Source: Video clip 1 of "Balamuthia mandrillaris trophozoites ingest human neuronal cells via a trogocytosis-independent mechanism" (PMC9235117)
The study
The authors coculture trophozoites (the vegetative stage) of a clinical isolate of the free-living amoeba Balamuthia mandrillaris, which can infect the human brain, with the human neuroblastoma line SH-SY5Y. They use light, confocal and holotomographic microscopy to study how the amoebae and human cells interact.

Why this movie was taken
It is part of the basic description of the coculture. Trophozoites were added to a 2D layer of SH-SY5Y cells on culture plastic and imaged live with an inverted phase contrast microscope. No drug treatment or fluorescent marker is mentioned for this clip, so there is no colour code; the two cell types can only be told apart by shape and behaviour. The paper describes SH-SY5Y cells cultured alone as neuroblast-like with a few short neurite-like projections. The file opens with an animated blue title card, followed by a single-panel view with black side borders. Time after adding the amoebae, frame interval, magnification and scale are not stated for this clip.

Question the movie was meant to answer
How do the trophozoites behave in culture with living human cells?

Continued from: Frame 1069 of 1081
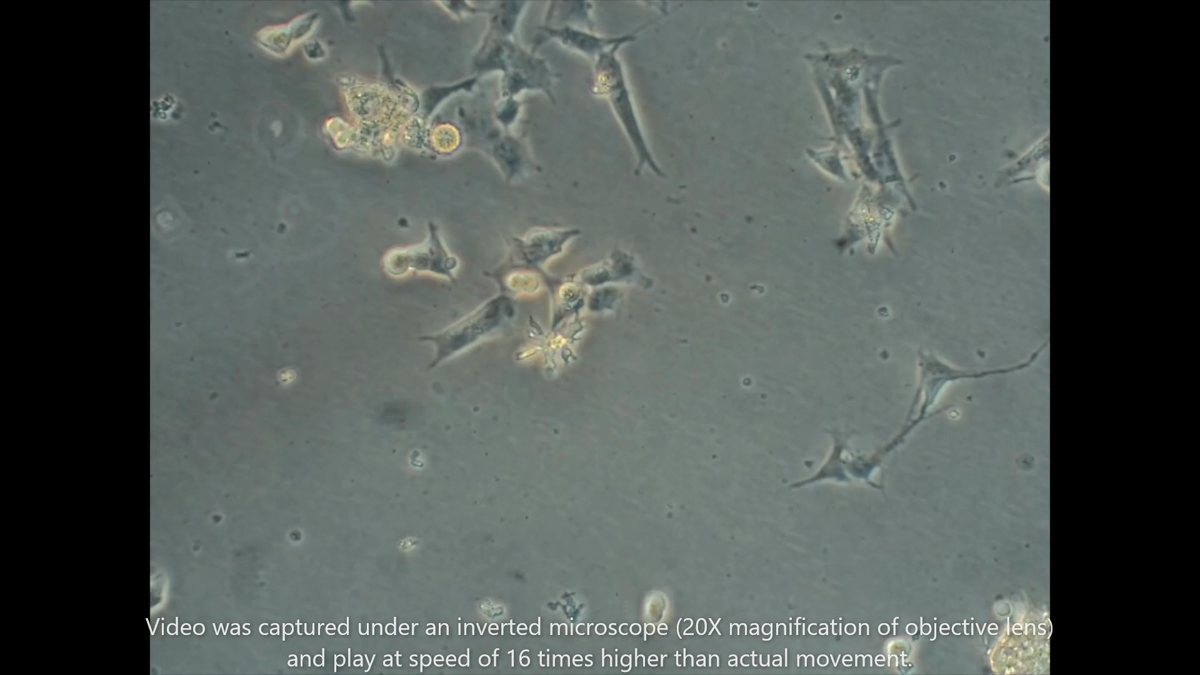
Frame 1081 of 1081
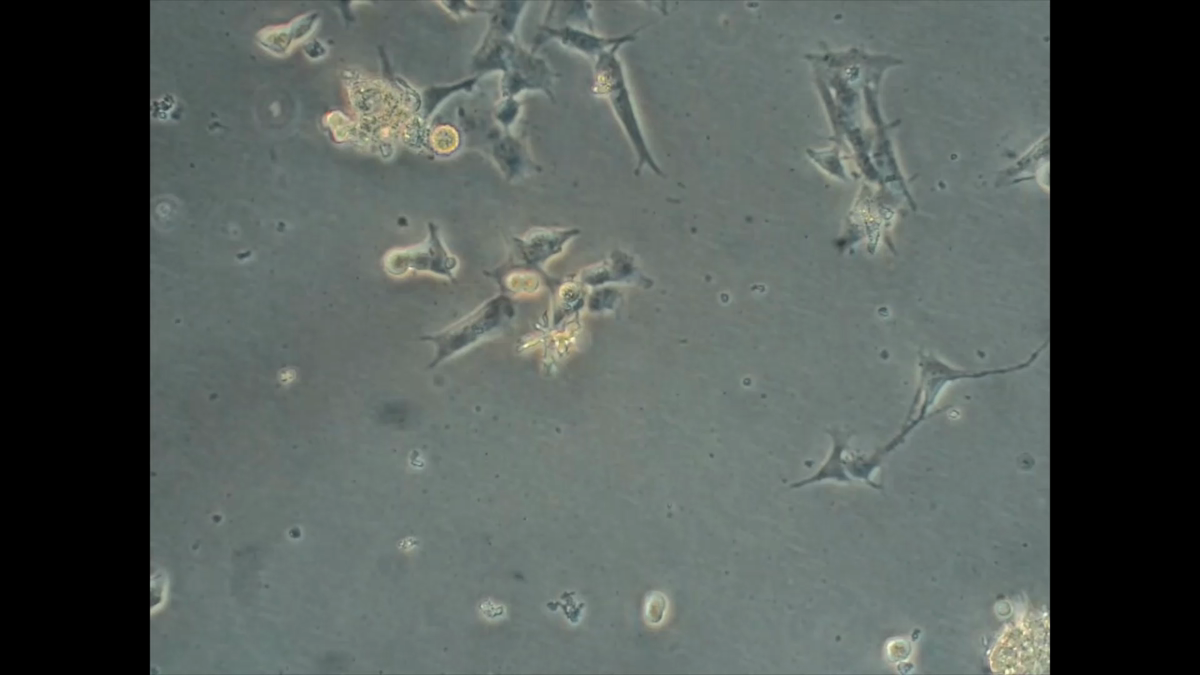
The trophozoite begins to close one side of its star, drawing some arms in beside the central human cells. Over what is probably six to eight seconds of real time, the forked arm on the side away from the elongated SH-SY5Y cell folds into the bright body, which spreads and forms short refractile fingers. The arms facing the elongated cell persist, as does the slender branch at the foot of the granular body. Probably actomyosin contraction is outpacing actin-driven extension on one side only, as at the start of its earlier compact phases. The dark process at the base of the granular body stays in place, again favouring a human cell.

The upper granular mass alters only small details at its edges. With the caption gone, a similar coarse mass with rounded bodies beside it is exposed on the sparse side; it could be amoebae, dying human cells or both.

Most flat SH-SY5Y cells and their neurites end the clip attached and unretracted, except the small cell beyond the upper mass, which ends shortened and refractile. The recording therefore shows repeated probing and reversible contact, but neither engulfment nor lysis; its few minutes cannot exclude slower damage.

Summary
*Balamuthia* trophozoites move by remodelling actin-driven pseudopodia, while SH-SY5Y cells stay anchored by adhesions and neurites. Frames 1–298 are title card. Live frames 301–1081 probably cover about 7–8 minutes at 16 times speed, assuming 25–30 frames per second, most likely around 24 hours of coculture.

The central trophozoite branches over bare plastic (301–331), flanks and then leaves the granular body as it swings its front around (331–601), contracts against the human group (601–694), then reaches out again (694–799). It nearly detaches by 841, lets go of the granular body at about 859, turns back by 970, spreads into a star by 1066 and starts to close one side of it by 1081. Probably actomyosin contraction recovers cytoplasm from one arm as actin assembly builds another, so it probes widely with little net travel.

The upper granular mass keeps remodelling, and probably contains living amoebae. Most flat human cells keep their shape. Two human cells change: the bright round cell in the central group becomes two-lobed, and a small flat cell beyond the upper mass draws in its tail and turns refractile.

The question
The movie answers this partly. Trophozoites stay active among living human cells, extending and withdrawing branched pseudopodia and making reversible contacts. Frames 304–331 show branches remodelling; 349–405 show branches flanking a round body and withdrawing without taking it up; 466–601 show the front swinging and folding back; 799–861 show contacts released with the human cells intact in outline; and 931–1081 show renewed probing. Many human cells remain spread despite amoebae nearby.

No engulfment, pulling-off or lysis is demonstrated. Feeding, secreted damage and effects over hours remain untested, because the recording is short, only one amoeba can be followed clearly, phase contrast cannot separate over, under and inside, and there is no amoeba-free control. Elsewhere, dense untreated amoebae typically clear a fibroblast layer in about a day [PMC6212833], far longer than this clip.

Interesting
1. The bright round cell in the central group, a trophozoite's neighbour, becomes about a sixth longer over the clip and shows a clear waist by about frame 970, ending as a touching pair. This probably is a human cell dividing, so nearby amoebae may not block mitosis. In HeLa cells the furrow is half closed about 15 minutes after anaphase begins [PMC1853238], so a shallow waist within 7–8 minutes would fit. Moderately sure; a dying cell or two overlapping cells could look similar. Test with histone-labelled SH-SY5Y and longer imaging.

2. The small human cell beyond the upper mass draws in its tail, slowly from about frame 500 and mostly between 694 and 890, then becomes thicker and brighter, without visible amoeba contact. It could be ordinary retraction, entry into mitosis, or early injury by secreted enzymes. The shortening is clear, the cause unknown. Test with amoeba-conditioned medium, protease inhibitors and a viability dye.

3. The coarse mass beside human cells becomes lumpier while remodelling, and the round body at its edge shifts to and fro by up to about four fifths of its own width while the flat cells around it stay still. The two may be mechanically linked, and amoebae may gather around a human cell or feed on a dying one. Low confidence in composition. Test by labelling both species differently, adding a death dye, and using confocal sections to separate clustering from ingestion.

